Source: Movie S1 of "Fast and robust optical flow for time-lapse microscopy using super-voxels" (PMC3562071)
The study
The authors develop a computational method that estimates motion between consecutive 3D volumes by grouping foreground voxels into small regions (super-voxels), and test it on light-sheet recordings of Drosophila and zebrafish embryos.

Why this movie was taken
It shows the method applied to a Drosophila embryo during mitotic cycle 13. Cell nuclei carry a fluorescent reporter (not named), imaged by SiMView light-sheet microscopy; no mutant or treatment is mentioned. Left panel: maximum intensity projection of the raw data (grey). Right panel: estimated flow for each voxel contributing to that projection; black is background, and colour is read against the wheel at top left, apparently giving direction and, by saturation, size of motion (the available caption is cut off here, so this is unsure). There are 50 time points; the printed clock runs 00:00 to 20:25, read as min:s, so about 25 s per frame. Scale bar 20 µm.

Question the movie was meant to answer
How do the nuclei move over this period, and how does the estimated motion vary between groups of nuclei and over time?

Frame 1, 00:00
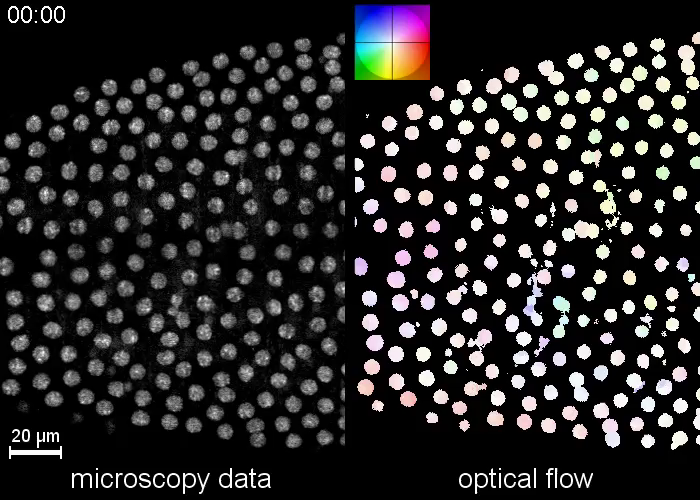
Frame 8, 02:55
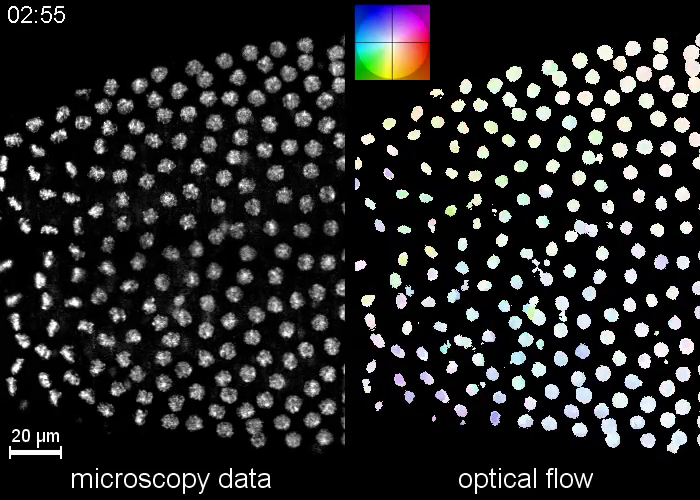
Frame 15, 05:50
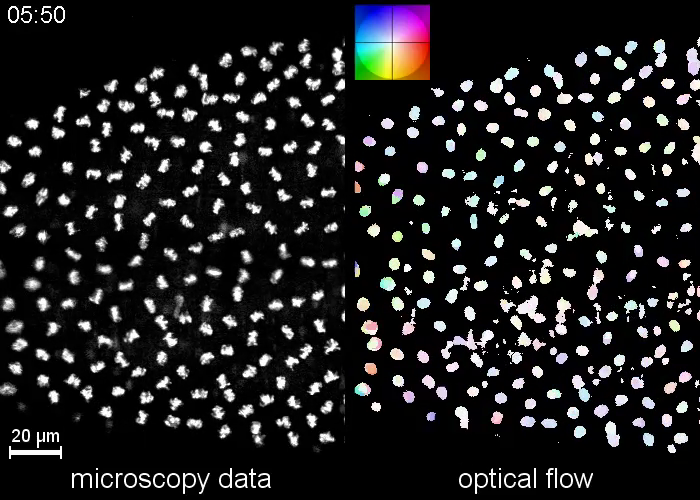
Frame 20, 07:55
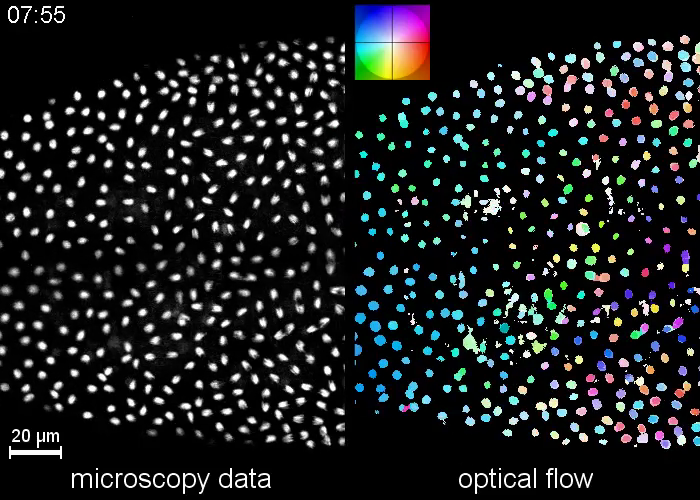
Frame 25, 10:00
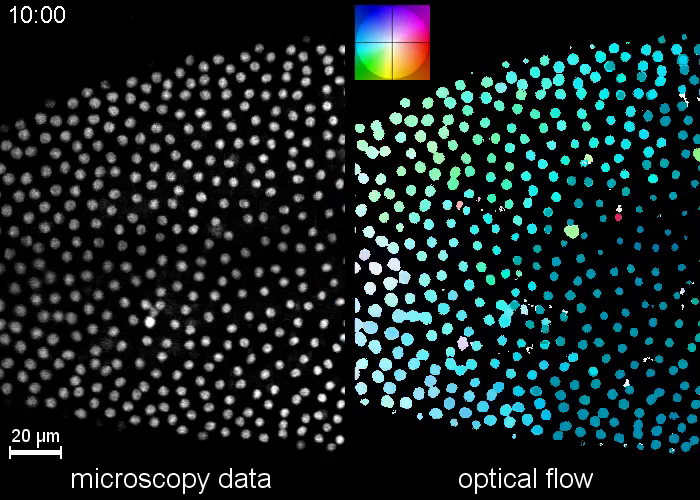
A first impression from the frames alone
A second, larger abnormal body hardly follows the poleward sweep, then drops out of the segmentation. Seen: two touching bodies at 00:00 become a broad irregular mass with little estimated motion during metaphase (04:35-06:40), then a large round body from 07:30. From 08:45 to 10:25 it keeps pale flow and shifts only a few micrometres while its neighbours stream poleward. I cannot follow it after about 10:25. In the raw panel the site looks like a dim haze rather than a bright clump. The notes do not describe it. Inference: it could be a yolk nucleus, a nucleus already falling below the cortex, or an undivided nucleus that lost its cortical anchor. It contrasts with the bright body, which does move with the layer.

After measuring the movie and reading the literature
A dim body barely joins the nuclear sweep
One dim, nucleus-sized body in a fly embryo, which may lie beneath the surface layer, stays undivided while the nuclei around it divide, moves only about a fifth to a quarter as far as they do when they sweep sideways, and stays faintly visible to the end of the movie.

The test that would settle this, the depth of the body, cannot be run: the movie is a projection and the flow omits the radial component. What follows concerns one body in one embryo.

As the thirteenth division wave passes, newborn surface nuclei stream about 15 µm sideways and partly return. The first reader noticed one body that hardly joined in. That survives checking; the story around it needs correcting.

The site is a dim, soft-edged, roughly round body about 5 µm wide, present from the first frame. The "two touching bodies" are this body beside an ordinary nucleus, and the "irregular mass" is the mask joining it to neighbouring chromosome plates. It stays single while its neighbours divide. It is not inert: its centre brightens modestly at metaphase, from 70-88 to 100-111, then falls again. Chromatin could do this, but so could halo from adjacent plates.

Between frames 20 and 27, 12 of 12 completed neighbour tracks moved 37-46 pixels; the body moved about 8, the same way. A second method gave 6 pixels over frames 22-25, against a median of 21.5 in 50 random windows. The authors' flow agrees in frames 23-26, not in frame 21. The lag is real in the projection.

It does not disappear at 10:25. Daughter nuclei slide over it, then it shows in a gap to the last frame, above the 99th percentile of other gaps in 9 of 9 frames sampled from 33 on. It is fainter by then, so sinking is not excluded.

Whether other dim sites behave alike is mixed: of five, two lag, one moves like the surface, and two could not be matched. Dim pieces across the field have low flow on average, but were not identified.

The best reading is a nucleus beneath the cortex, either a yolk nucleus or one lost earlier. Dimness, damped motion and surface nuclei crossing its projected position fit; depth, identity and mechanism are inferred. Yolk glow, seen in Fig. 1B, is the main rival. Loss of anchoring during the movie is unlikely, since it is dim before division.

In the passages read, and in Figs 1-5, the source paper does not show it and describes all nuclei as moving collectively. Subcortical and yolk nuclei are known (nearest: PMC13197460), as is the sweep with partial return (PMC8641897; PMC3813724). What remains possibly new is the measured lag of one such body. The original volumes could test it.

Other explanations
(1) Yolk autofluorescence, a clump, or out-of-focus haze (about 0.20). For: Fig. 1B shows interior glow; many dim pieces have low flow. Against: rounder, nucleus-sized, always one body; brightens somewhat at mitosis, though halo is not excluded.
(2) Segmentation or flow-smoothing artefact (<0.05 for the lag itself). For: the mask merges it with neighbours in frames 1-18. Against: lag is measured in raw pixels by two methods.
(3) A cortical nucleus that fails this division and detaches during the movie (about 0.05). For: undivided, modest mitotic brightening. Against: already dim and blurred at 00:00, before division.
(4) Sinking after 10:25 (a later fate compatible with 1 and the best reading; undecided). For: brightness falls from ~70 to 27-43. Against: still present at 20:25, and the apparent loss coincides with nuclei passing over it.

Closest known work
Nearest: PMC13197460 (opened, passages read). Same: cortical, subcortical (18-45 µm deep) and yolk nuclei are distinguished; a few subcortical nuclei occur at normal temperature. Differs: depth measured there; the passages read report no sideways lag in the sweep.
PMC8641897 (opened, passages read). Same: nuclei go poleward after mitosis and partly return; notes phototoxicity may make nuclei fall into the yolk. Differs: cortical array only.
PMC3813724 (opened, passages read). Same: collective displacement after division; its sketch notes a few nuclei inside a viscoelastic yolk. Differs: no interior nuclei tracked in the passages read.
PMC10645513 (not opened; abstract seen): models of cortex-driven flow and nuclear transport.
Left as possibly new: the measured lag of one probable subcortical nucleus.

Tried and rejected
My first version said the body does not condense; a check shows a modest mitosis-timed brightening, so that claim is dropped. The first automatic haze tracker lost the body after frame 27; enlarged frames and gap controls show it is still there. The seeded track uses hand-picked starts and its fit values at overlap frames (e.g. 21, 28, at the limit) were discarded; masked matching checks the lag without that track, though its window was chosen by hand. Kymographs suggested more than one lagging haze; only 2 of 5 held. Ten searches found nothing on sideways lag of subcortical nuclei but returned few papers on yolk nuclei or fallout, so absence in print is weakly tested.

